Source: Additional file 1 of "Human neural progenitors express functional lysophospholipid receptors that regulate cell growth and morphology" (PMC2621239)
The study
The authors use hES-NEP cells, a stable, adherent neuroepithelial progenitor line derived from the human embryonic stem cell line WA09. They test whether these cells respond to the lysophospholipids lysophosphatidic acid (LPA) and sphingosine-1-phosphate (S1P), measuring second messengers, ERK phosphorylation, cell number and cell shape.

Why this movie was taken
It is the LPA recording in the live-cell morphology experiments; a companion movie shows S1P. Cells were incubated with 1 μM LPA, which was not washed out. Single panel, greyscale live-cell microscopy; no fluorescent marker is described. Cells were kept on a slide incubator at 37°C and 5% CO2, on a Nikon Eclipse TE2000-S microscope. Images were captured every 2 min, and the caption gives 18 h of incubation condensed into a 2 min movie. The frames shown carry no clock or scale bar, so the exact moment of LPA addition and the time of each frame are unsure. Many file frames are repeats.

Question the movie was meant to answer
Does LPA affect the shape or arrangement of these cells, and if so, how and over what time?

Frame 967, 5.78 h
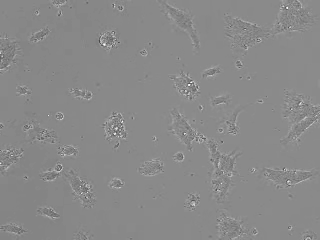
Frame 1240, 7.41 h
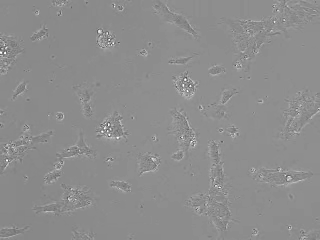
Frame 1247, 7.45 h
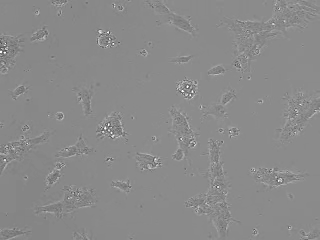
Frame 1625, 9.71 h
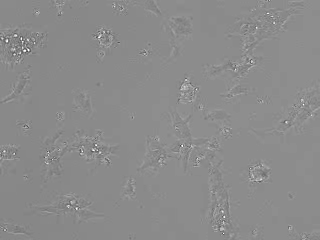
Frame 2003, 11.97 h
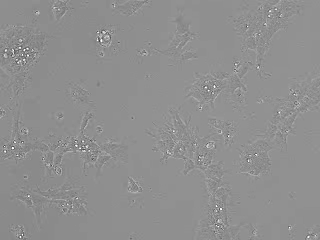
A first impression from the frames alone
A compact island stationary for hours is shifted bodily toward its neighbour soon after they join. Seen: the left-central island keeps nearly the same place from about 0.5 h to 8.23 h. By 8.74 h the whole refractile mass sits clearly closer to the peaked pair, which contacted it at about 8.43 h (earlier note), and it stays there through 9.71 h. The lone round cell above it and the fixed optical mark do not move, so this is not stage drift. Established: contractile cells joined by cadherins can pull a partner whose substrate adhesion is weak. Inference: the contracted island was only loosely anchored and was tugged as a unit, before broadening into the arched mass. The notes describe elongation and joining, but not this translation. Active crawling by the island is the main alternative.

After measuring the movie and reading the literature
Cell island stretches, then snaps toward its neighbour
One clump of human neural progenitor cells that had hardly moved for about eight hours began stretching toward a neighbour shortly before they visibly joined, then jumped closer within about two minutes as its rear spikes disappeared; one clump in the companion movie made a similar jump without touching a neighbour.

A compact island of neural progenitors sits left of centre in the LPA movie. The first reader said it kept its place for hours, then was carried bodily toward a neighbouring pair after joining, and proposed that the pair tugged a loosely anchored island. The cause cannot be settled here: force, link cutting and adhesion labels are missing, there is no untreated control, and the event is one island.

The movement itself is real. Fixed marks do not move, there is no splice at the event, and both edges shift. The rest period was quiet but not perfectly still: the body mask wandered within about 6 px and the bright bodies within about 13 px.

At full cadence there are two phases. From about 8.32-8.35 h the front edge advances while the rear barely moves. By frame 1411 the body has shifted about 5 px since 1387, modestly more than any comparable baseline change of 2.7-3.9 px. By eye the gap is open until about 1405-1411 and the join continuous by 1417-1429; automatic joining comes later and depends on threshold. A faint line crosses the gap at 1387-1393, so an earlier thin contact is possible.

Two rear spikes stay in place as the body draws away. Between 1453 and 1459 (8.67-8.71 h) they vanish and the island jumps 11.6 px, rear 19 px, front 7-8 px. Area falls at two thresholds but not at the strictest, where the jump is also spread over two steps. Rear release fits best; that the spikes bore load is inference. Simple loose anchorage does not fit a rear that held for over 20 minutes.

The S1P movie gives one comparison: an island jumps 13.5 px in one kept frame, both edges moving, no neighbour within 23 px, toward a thin mark. So a bodily jump does not require contact. This case lacks clear rear spikes, so it does not support rear release as such. A third candidate, in the LPA movie at 1309-1315, proved to be retraction of one end. A census of 53 tracks found no further clean bodily jump, but it missed the known event, so no rate follows.

Pull by the partner remains possible as a helper, since most displacement follows the join and points along the link.

The paper reports bulk, ROCK-dependent aggregation and recovery, with stills too far apart to show this. Sudden translation after rear failure is known in single cells, and tension between neural clusters has been proposed. I score this as one well-resolved event of a familiar kind.

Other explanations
1. Partner tugs a loosely anchored island after joining (first reader). For: most displacement comes after the join, along the link. Against: front-led stretching begins before a visible join, the rear held for over 20 min, and 1 S1P island jumped without contact. About 15% as main cause.
2. Pull through a thin process before body contact. For: faint line at 1387-1393. Against: close to compression noise, and its owner is unknown. About 18%.
3. Crawling with an ordinary rear retraction and no elastic recoil. For: area does not fall at the strictest threshold. Against: front +7 to +8 px and rear +19 px in one kept frame at the other two. About 6%.
4. Drift, splice or codec artefact. Against: fixed marks and frame differences. Under 1%.
5. Only bright bodies rearrange. Refuted: both edges move.

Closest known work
Nearest opened: PMC6414652 (passages): mesenchymal cells stay stagnant while extending and contracting, then trailing-edge adhesion failure gives sudden forward translation. Same: hold, stretch, rear loss, jump. Differs: elastic store is a soft fibre matrix. Left as new: only that the moving unit here is a multicellular neural progenitor island next to a fresh junction, n = 1.
PMC3222678 (opened, a check, passages): neuronal clusters merge, tension in neurite bundles proposed to drag neighbours closer. Same: neural clusters joining, pulling idea. Differs: neurons, neurite bundles, hours to days.
PMC10881163 (not opened, abstract opening): fibroblasts show abrupt retractions of a narrow trailing edge. Differs: single fibroblasts.
PMC4357610 (not opened, abstract opening): LPA and S1P in human neural progenitors, differentiation rather than motion.
PMC2621239 (source, opened in passages): bulk aggregation only.

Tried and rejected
- My first draft claimed similar jumps in 'other clumps' of both movies. The edge test cut this to 1 S1P island; the LPA 1309-1315 event is one-sided retraction.
- First automatic jump search mostly found brightness changes and missed the known event; the track census also did not list it. Neither gives a rate.
- Many large census steps are alternating mask merges and splits (front +20 then rear +20), not motion.
- Body-mask positions after 1459 in a check take in the partner and were not used.
- Partner position by texture mass (about 64, 56, then 62) is too dependent on the box to tell who pulls.
- Averaging frames to prove a pre-contact thread was suggestive only.
- Drift, splice and keyframe checks: negative.

